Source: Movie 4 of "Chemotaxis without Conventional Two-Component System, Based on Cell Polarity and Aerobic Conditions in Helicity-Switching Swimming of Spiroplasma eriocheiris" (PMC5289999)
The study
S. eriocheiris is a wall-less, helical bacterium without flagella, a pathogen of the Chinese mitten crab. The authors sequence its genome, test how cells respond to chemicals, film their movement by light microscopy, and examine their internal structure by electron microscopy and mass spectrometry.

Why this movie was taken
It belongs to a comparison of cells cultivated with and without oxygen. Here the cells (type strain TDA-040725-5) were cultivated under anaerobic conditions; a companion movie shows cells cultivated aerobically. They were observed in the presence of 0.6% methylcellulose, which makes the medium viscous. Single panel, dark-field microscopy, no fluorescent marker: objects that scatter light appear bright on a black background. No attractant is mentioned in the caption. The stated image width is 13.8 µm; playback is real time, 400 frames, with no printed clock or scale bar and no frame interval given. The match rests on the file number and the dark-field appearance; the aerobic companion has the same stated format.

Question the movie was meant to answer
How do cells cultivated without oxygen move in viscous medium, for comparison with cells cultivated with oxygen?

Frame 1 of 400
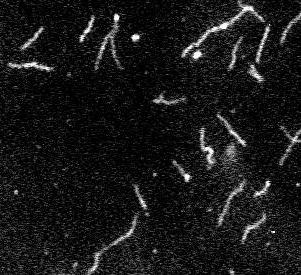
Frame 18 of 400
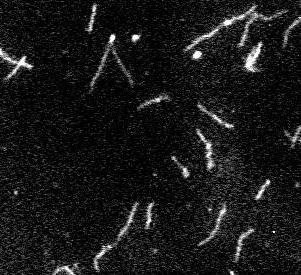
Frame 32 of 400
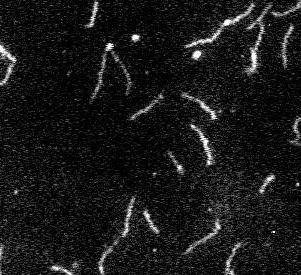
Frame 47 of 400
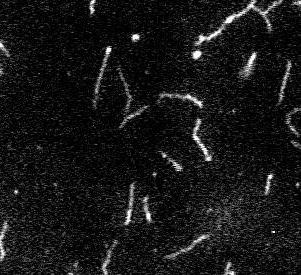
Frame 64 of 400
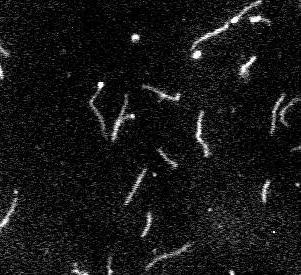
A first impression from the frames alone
A Y-shaped pair opens lengthwise down to a shared rear knob, then separates: possible last stage of longitudinal division. Seen: at frame 1 two similar, thin, dim arms merge into a short common stem that ends in one bright knob. By frames 12–18 the stem is gone and the arms form an inverted V meeting at the knob. By frame 46 one arm has swum off and the other keeps the knob. Both arms lead with their free tips throughout. Established: longitudinal scission has been described in another spiroplasma, S. poulsonii. Inference: opening along the length toward one pole, with two equal thin arms, fits the end of such a division. Against it: other Ys in this movie form by collision and come apart (for example frames 69–149), and this pair was already forked at frame 1, so its origin is unseen.

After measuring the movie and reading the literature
Forked bacteria are touching cells, probably not dividing
A Y-shaped pair of swimming spiroplasmas really does open down to one bright tail knob and come apart, but in the same movie at least two pairs of plainly separate cells make and undo the same kind of fork, so it is better read as temporary contact than as cell division.

The decisive tests, for membrane continuity and DNA content, cannot be made on a dark-field movie, and this pair is already forked at frame 1. What can be asked is whether its behaviour is special to division. It is not.

The sequence is real. A stem of 15-23 px shrinks to about 5 px by frame 12 and is nearly gone by 34-40; the right arm leaves at 40-42 and the other keeps the knob. The knob-to-tip distance does not grow (slope -0.07±0.04 px/frame), so the right cell peels from its front with its rear near the knob. The arms are not twins: 55-60 px against 42-46 px once apart, the shorter one dimmer. Knob brightness is unchanged by the separation.

I followed five forks in this movie that opened lengthwise and released. In two, the cells were plainly separate beforehand. At frames 186-190 a cell approaches the same knobbed cell across a gap, aligns, makes a Y by 216-222, an inverted V at the knob by 225-229, and leaves by 231. At 112-120 two cells without a knob are far apart; they cross, form a Y at 146-148 and part at 150. Two more forks leave a bundle built from cells seen apart, with identities lost inside. The fifth is the pair in question. No single filament was seen becoming a Y. In all three forks opening to this knob, the knob-to-tip path failed to lengthen, so a held rear is no mark of division.

Some results do not favour contact. The stem is slightly dimmer than two tails summed (623 against about 700) and dimmer than contact-formed stems, though those are not matched. The strands are unresolved near the knob. The detached cell is about 11 px shorter than its former path, a larger gap than in the other events.

In aerobic Movie 1, a Y persists and comes apart near frame 395, while a free cell passes through it. Movies 2 and 3 cannot test this. The source paper does not discuss forks in the passages read; Figures 3 and 4 show none, and Figure 5A shows touching cells. In S. poulsonii, Y-shaped division rests on cytoplasmic continuity and equal arms; continuity is unshown here and the arms differ.

Observation confirmed; division not supported. Temporary contact is about 90% likely for this pair, scission about 5%. What holds the cells together is untested.

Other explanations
1. Final stage of longitudinal scission: about 5%. For: opening toward one pole, rear held while front opens, stem 1.4 times one cell, Y-shaped division in S. poulsonii, origin unseen, stem slightly dimmer than two tails summed and dimmer than stems of contact-formed forks. Against: same geometry from separate cells in 2 of 5 forks; arms unequal in length and brightness, where S. poulsonii arms have identical length; knob not shared out on separation.
2. Pure optical crossing without any hold: about 4%. For: thin cells in a crowded field. Against: the right cell's rear stays near the knob for about 40 frames while the knob travels 0.83 px/frame. The two could swim abreast by chance.
3. Late transverse division or shared residual body at the knob: about 1%. Knob light does not change on separation, and one cell keeps the knob from frame 1 to about 260.
4. Imaging artefact: under 1%. No near-duplicate frames; fixed bright spots stay put.

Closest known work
Nearest: PMC4981714 (opened in part), Ramond et al. 2016. Y-shaped S. poulsonii read as longitudinal scission from TEM cytoplasmic continuity, FtsZ foci and drug tests; arms of identical length; 'zip-progression' speculated; twisting of two bacteria named as the alternative to exclude; live imaging not achieved. They cite branched forms in a crab spiroplasma (Wang et al. 2004, not opened). Same: Y outline, opening toward one pole. Differs: arms unequal here, continuity not shown, forks seen arising from separate cells.
What is left as new: only a live illustration that contact between swimming S. eriocheiris can imitate a dividing Y, a caution already implicit in Ramond et al.
PMC7609405 (opened in part): review; two division modes proposed, which species use which unclear; varied cell lengths argue against Y-division predominating.
PMC6244147 (opened in part): single-cell motility; no passage on pairing or Ys returned.
PMC5988712: abstract opening seen, not opened.

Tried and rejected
Measurements that went against, or did not help, my reading: (1) the focal stem (623±32) is below the two-tail sum (about 700) and dimmer than contact-formed stems (756-882 and 996-1426 on the same estimator); those involve more or brighter cells, so they are not matched, but brightness does not positively support two cells. (2) Two strands could not be resolved along the stem near the knob. (3) The gap between knob-to-tip path and detached length is larger in the focal pair (about 11 px) than in the controls (3-8 px), checks. (4) The no-sliding result fits both contact and scission. (5) The long arm of event A opened from partway along the cell, not down to the knob. Dropped: path tracing at frames 42-46 bridges the gap after separation (81.5 px at 46). A branched group at upper right is already touching at frame 1 and was not used. The idea of a sticky knob is not claimed: the fork at 112-150 has no knob.

